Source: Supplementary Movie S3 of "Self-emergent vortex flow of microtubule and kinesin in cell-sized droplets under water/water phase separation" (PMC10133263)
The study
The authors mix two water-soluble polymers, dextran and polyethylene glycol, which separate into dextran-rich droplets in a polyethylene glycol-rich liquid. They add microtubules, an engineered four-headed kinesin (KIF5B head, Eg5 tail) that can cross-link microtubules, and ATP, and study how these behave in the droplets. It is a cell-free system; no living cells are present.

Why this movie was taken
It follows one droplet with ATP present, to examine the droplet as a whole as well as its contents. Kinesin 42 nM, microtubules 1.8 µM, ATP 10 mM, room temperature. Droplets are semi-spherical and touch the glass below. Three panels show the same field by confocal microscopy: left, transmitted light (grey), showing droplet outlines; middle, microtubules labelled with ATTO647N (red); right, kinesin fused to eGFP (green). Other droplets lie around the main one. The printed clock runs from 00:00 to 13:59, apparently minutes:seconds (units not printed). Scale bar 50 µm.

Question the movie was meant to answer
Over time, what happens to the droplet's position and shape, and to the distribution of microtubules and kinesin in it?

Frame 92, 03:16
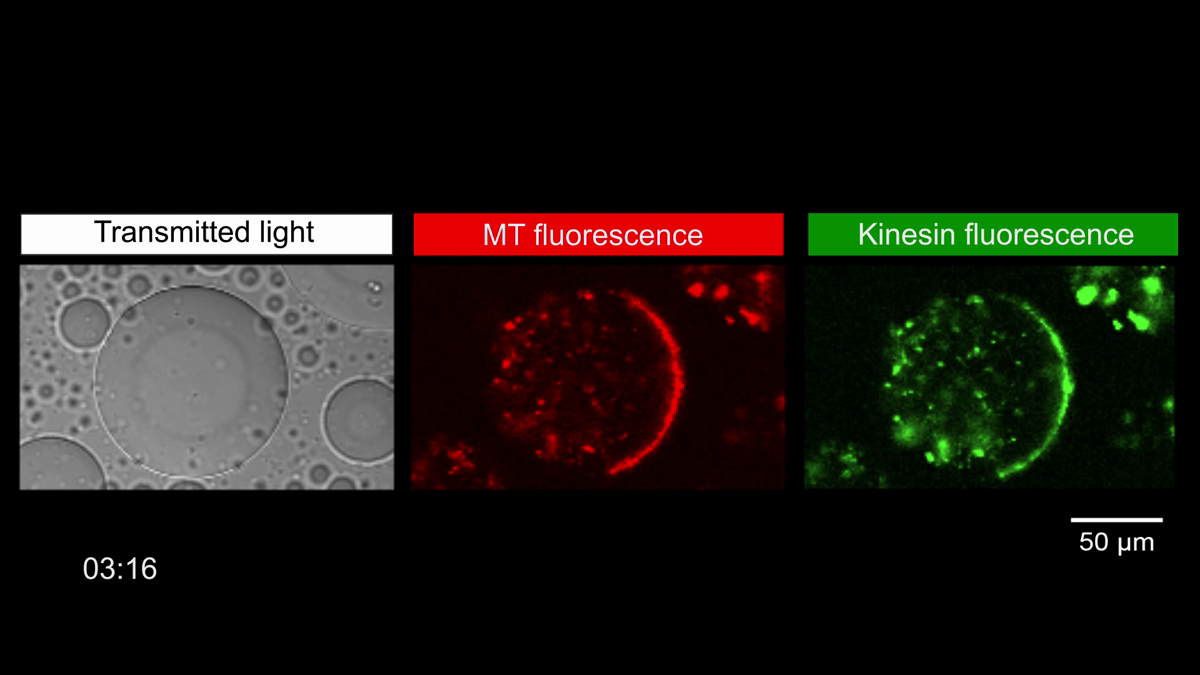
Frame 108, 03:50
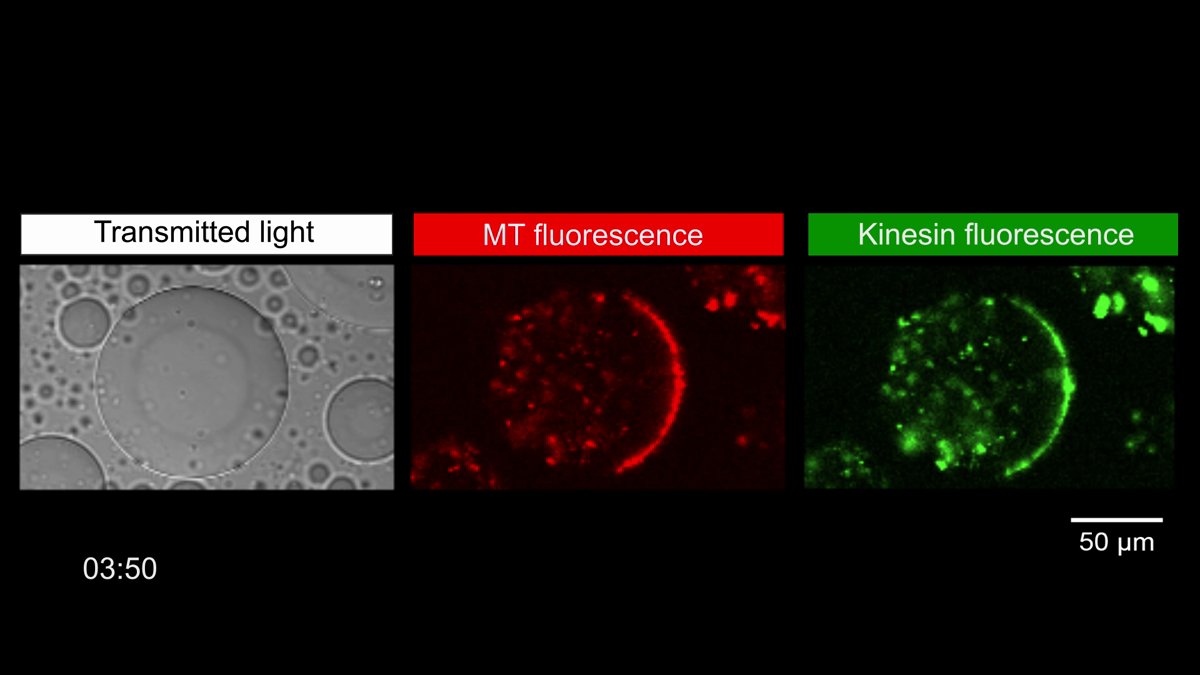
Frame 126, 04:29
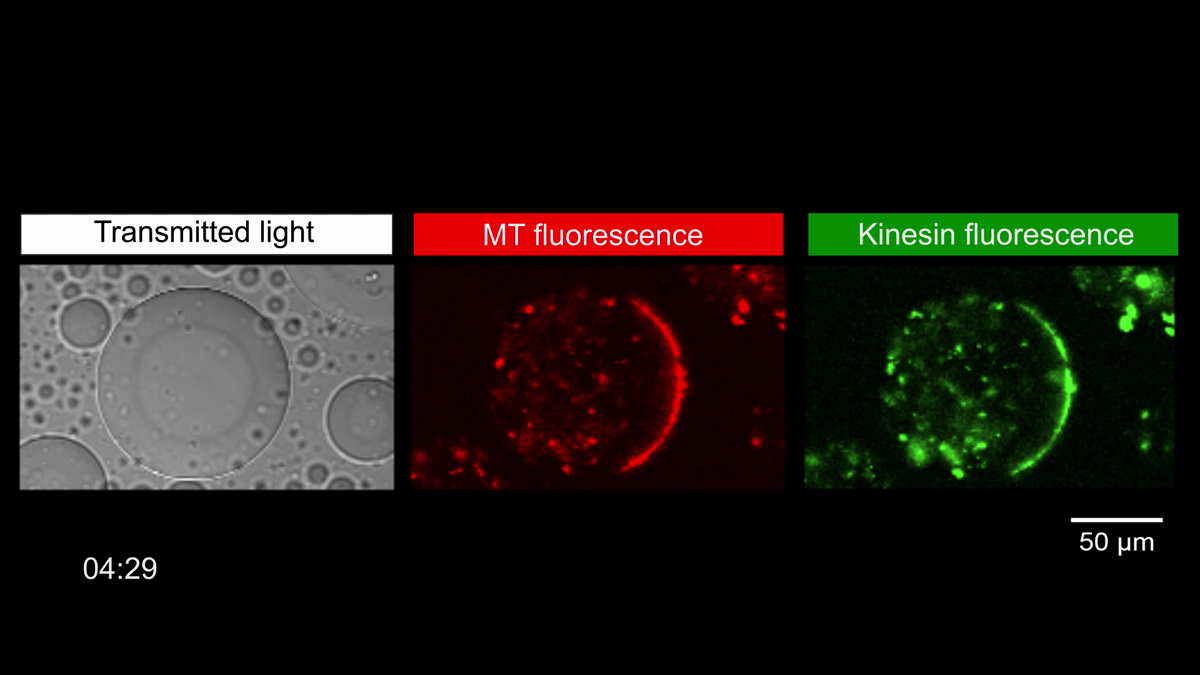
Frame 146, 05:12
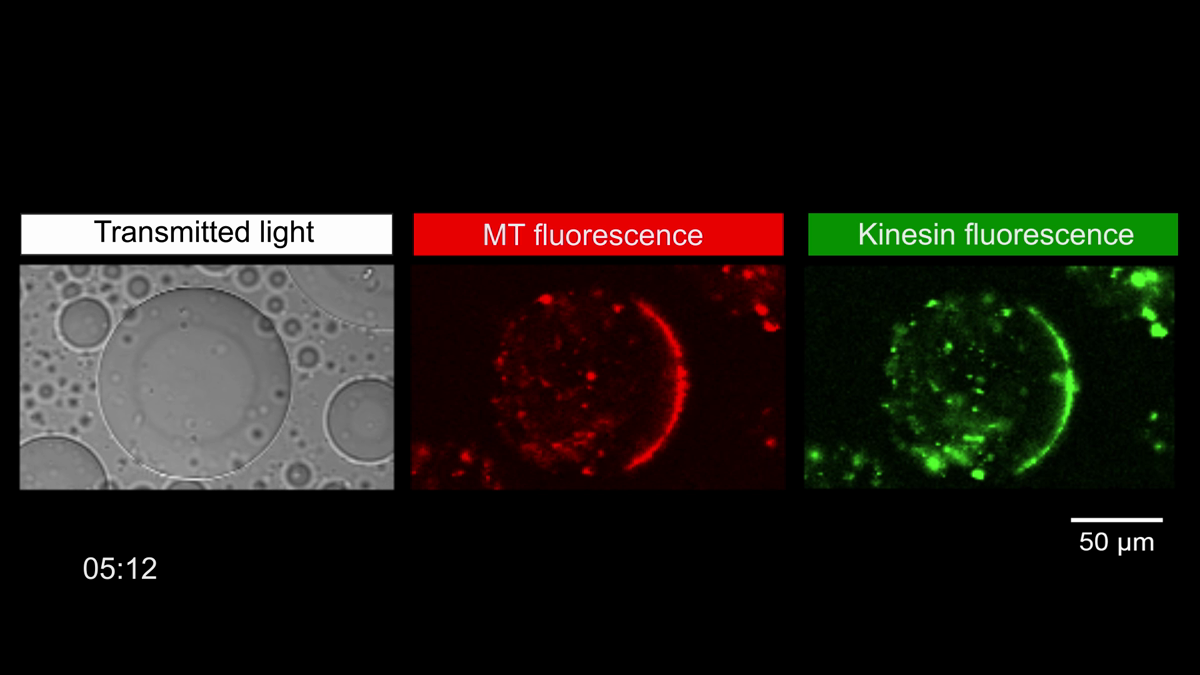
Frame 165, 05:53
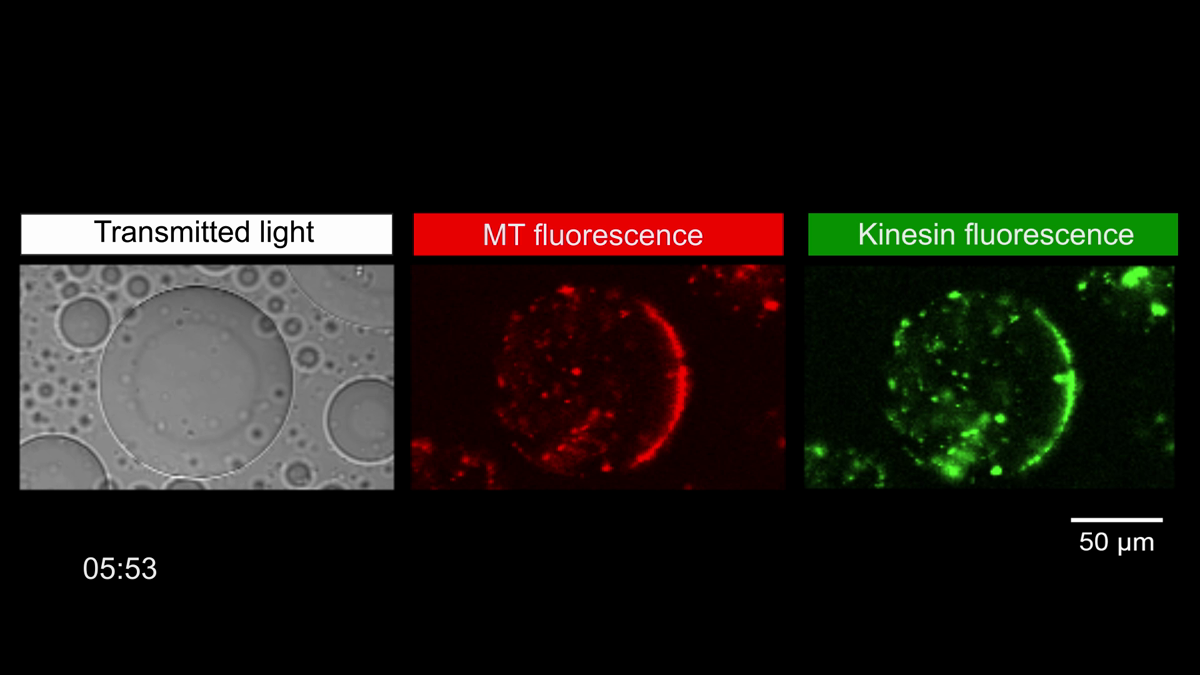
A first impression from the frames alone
A gap opens in the band while both ends are drawing in, then fades after new material packs onto the upper end. Frames: the kinesin band is continuous at about 03:16. A dim notch appears by about 03:50–04:29, is clear through 05:12–07:24, and is hard to see by about 08:46–09:10, after the first upper-rim clump has joined and compacted. The notes follow the opening but not the apparent healing. Inference: pure compression of a passive band by converging flow should close gaps, not open one near the middle. Opening would be expected if the network contracts toward separate nodes under internal tension. Later closure would follow if the added load compresses the upper segment against the lower one. This is one of the few features here that could separate motor contraction from flow compaction. A local tilt out of the optical section remains possible.

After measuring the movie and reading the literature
A dim seam in the band deepens, then closes
In one droplet, a dim seam already present in the motor–microtubule band widened to about 5 micrometres and later closed, but whether the band pulled itself apart cannot be told from this movie, and the arriving clump did not start the closing.

What cannot be tested comes first. Whether the band pulled itself apart needs a z-stack or a laser cut, and neither exists in the files I opened. The one control I could run came out against reading the gap as a special tear.

The gap itself is real. In one droplet, kinesin and microtubules both dim just above the node, to 37% and 53% of flank brightness near frame 165, over about 5–5.5 µm, and it is nearly gone by frames 256–291. Absolute brightness falls while the flanks do not, so bleaching is excluded, and no frames are spliced. It is the deepest seam in this band in both channels.

Two parts of the first description need changing. The gap is not a break in a continuous band: it grows from a dim seam present from the first frame and carried inward. And the clump that packs onto the upper end does not start the closing: recovery begins at about frames 172–188, the clump bridges to the band near frames 232–238, and the upper edge advances at a steady rate throughout.

Does opening imply tension? At large scale, no: the half-bands approach in 6 of 6 kinesin and 5 of 5 measurable microtubule steps while the gap opens. Locally, the gap edges part by about 3° in frames 80–112, mostly by the lower edge moving toward the node, and nearby patches separate by up to 3°. But when I tracked all neighbouring patches, 6 of 53 kinesin and 7 of 54 microtubule pairs separated by at least 2.5° at some time, elsewhere in the band too, and 3 of 37 and 4 of 32 seams deepened and recovered. Temporary local separation is therefore ordinary in this uneven, converging sheet, or within tracking error.

From frame 112 to 165 the notch deepens without widening, while a kinesin spur beside it comes into sharpness and the node's outer bump fades. This suggests movement through the optical plane, but the link is one slow shared trend (−0.23 once detrended), and no focus jump is seen.

Four rims in Movies S1 and S2 show narrow streaks but no such wide gap, at lower resolution. The parts of the paper I read do not report it. Cracks that open or merge in contracting microtubule–motor networks are published (PMC12136475). What is left is a single, unexplained interfacial instance.

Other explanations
1. The network tears locally under motor tension toward the node (first reader's idea), about 20%. FOR: in microtubules the line-to-patch distance goes from 6.0° (f38) to 9.0° (f68–86); in kinesin the patch splits and its pieces go from 2.5–3° to 5.5° apart by f92. AGAINST: such separations are ordinary in this band. With an automatic tracker, 6 of 53 kinesin pairs and 7 of 54 microtubule pairs rise by 2.5° or more at some time, as far away as +15° or −40°. That tracker recovers the kinesin split (2.6° to 5.2°) but not the microtubule 6-to-9° rise, whose patch is broad. The whole flanks approach.
2. Out-of-plane movement alone, about 25% (part of the best explanation). It does not by itself explain edges parting. Supplementary Fig. S2 shows rounded droplets in z, so a section misses most of the band.
3. Clump load closes the gap: against the data (under 5%). Recovery begins about 45–60 frames before contact and does not speed up.
4. Bleaching, gain, splicing, clipping: excluded.

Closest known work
PMC12136475 (passages read), nearest: in light-controlled microtubule–motor networks, imposed gaps and cracks merge by active crosslinking, or open further above a critical angle as the network contracts. Same: cracks open or close in a contracting microtubule–motor network. Differs: imposed cracks, no droplet interface. Left as new: only a spontaneous, single, interfacial instance, cause unknown.
PMC7349012 (passages read): patchy actomyosin cortex on droplet interfaces contracts into merging clusters; no gap tracked.
PMC4764552 (passages read): commentary on bulk network contraction; no interface or gap.
PMC10133263: source paper. Four searches.

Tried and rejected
Against the tension reading: (a) whole-flank correlation: the half-bands approach in 6 of 6 kinesin and 5 of 5 measurable microtubule steps from f76 to f172; the exceptions later are f172–188 (+0.27 and +0.61°) and one microtubule step at f220 (+0.40°). (b) Velocity map at about 12° windows shows no clear extension at the notch during f76–150, though too coarse for a 3° event. (c) Control tracking: separations of 2.5° or more are not special to the notch. I had called the local stretch a qualified yes before running this; it is now withdrawn to "possible". I had also said the second seam at +30 to +43° never changes: it too deepens and partly recovers (kinesin 0.61, 0.49, 0.71), so that statement is withdrawn.
Against the tilt reading: detrended correlation −0.23, no focus jump. Radial step at the notch: 1–2 px, confounded by the spur. First S1/S2 circle fits drifted, redone with fixed radius. First crops missed the band.

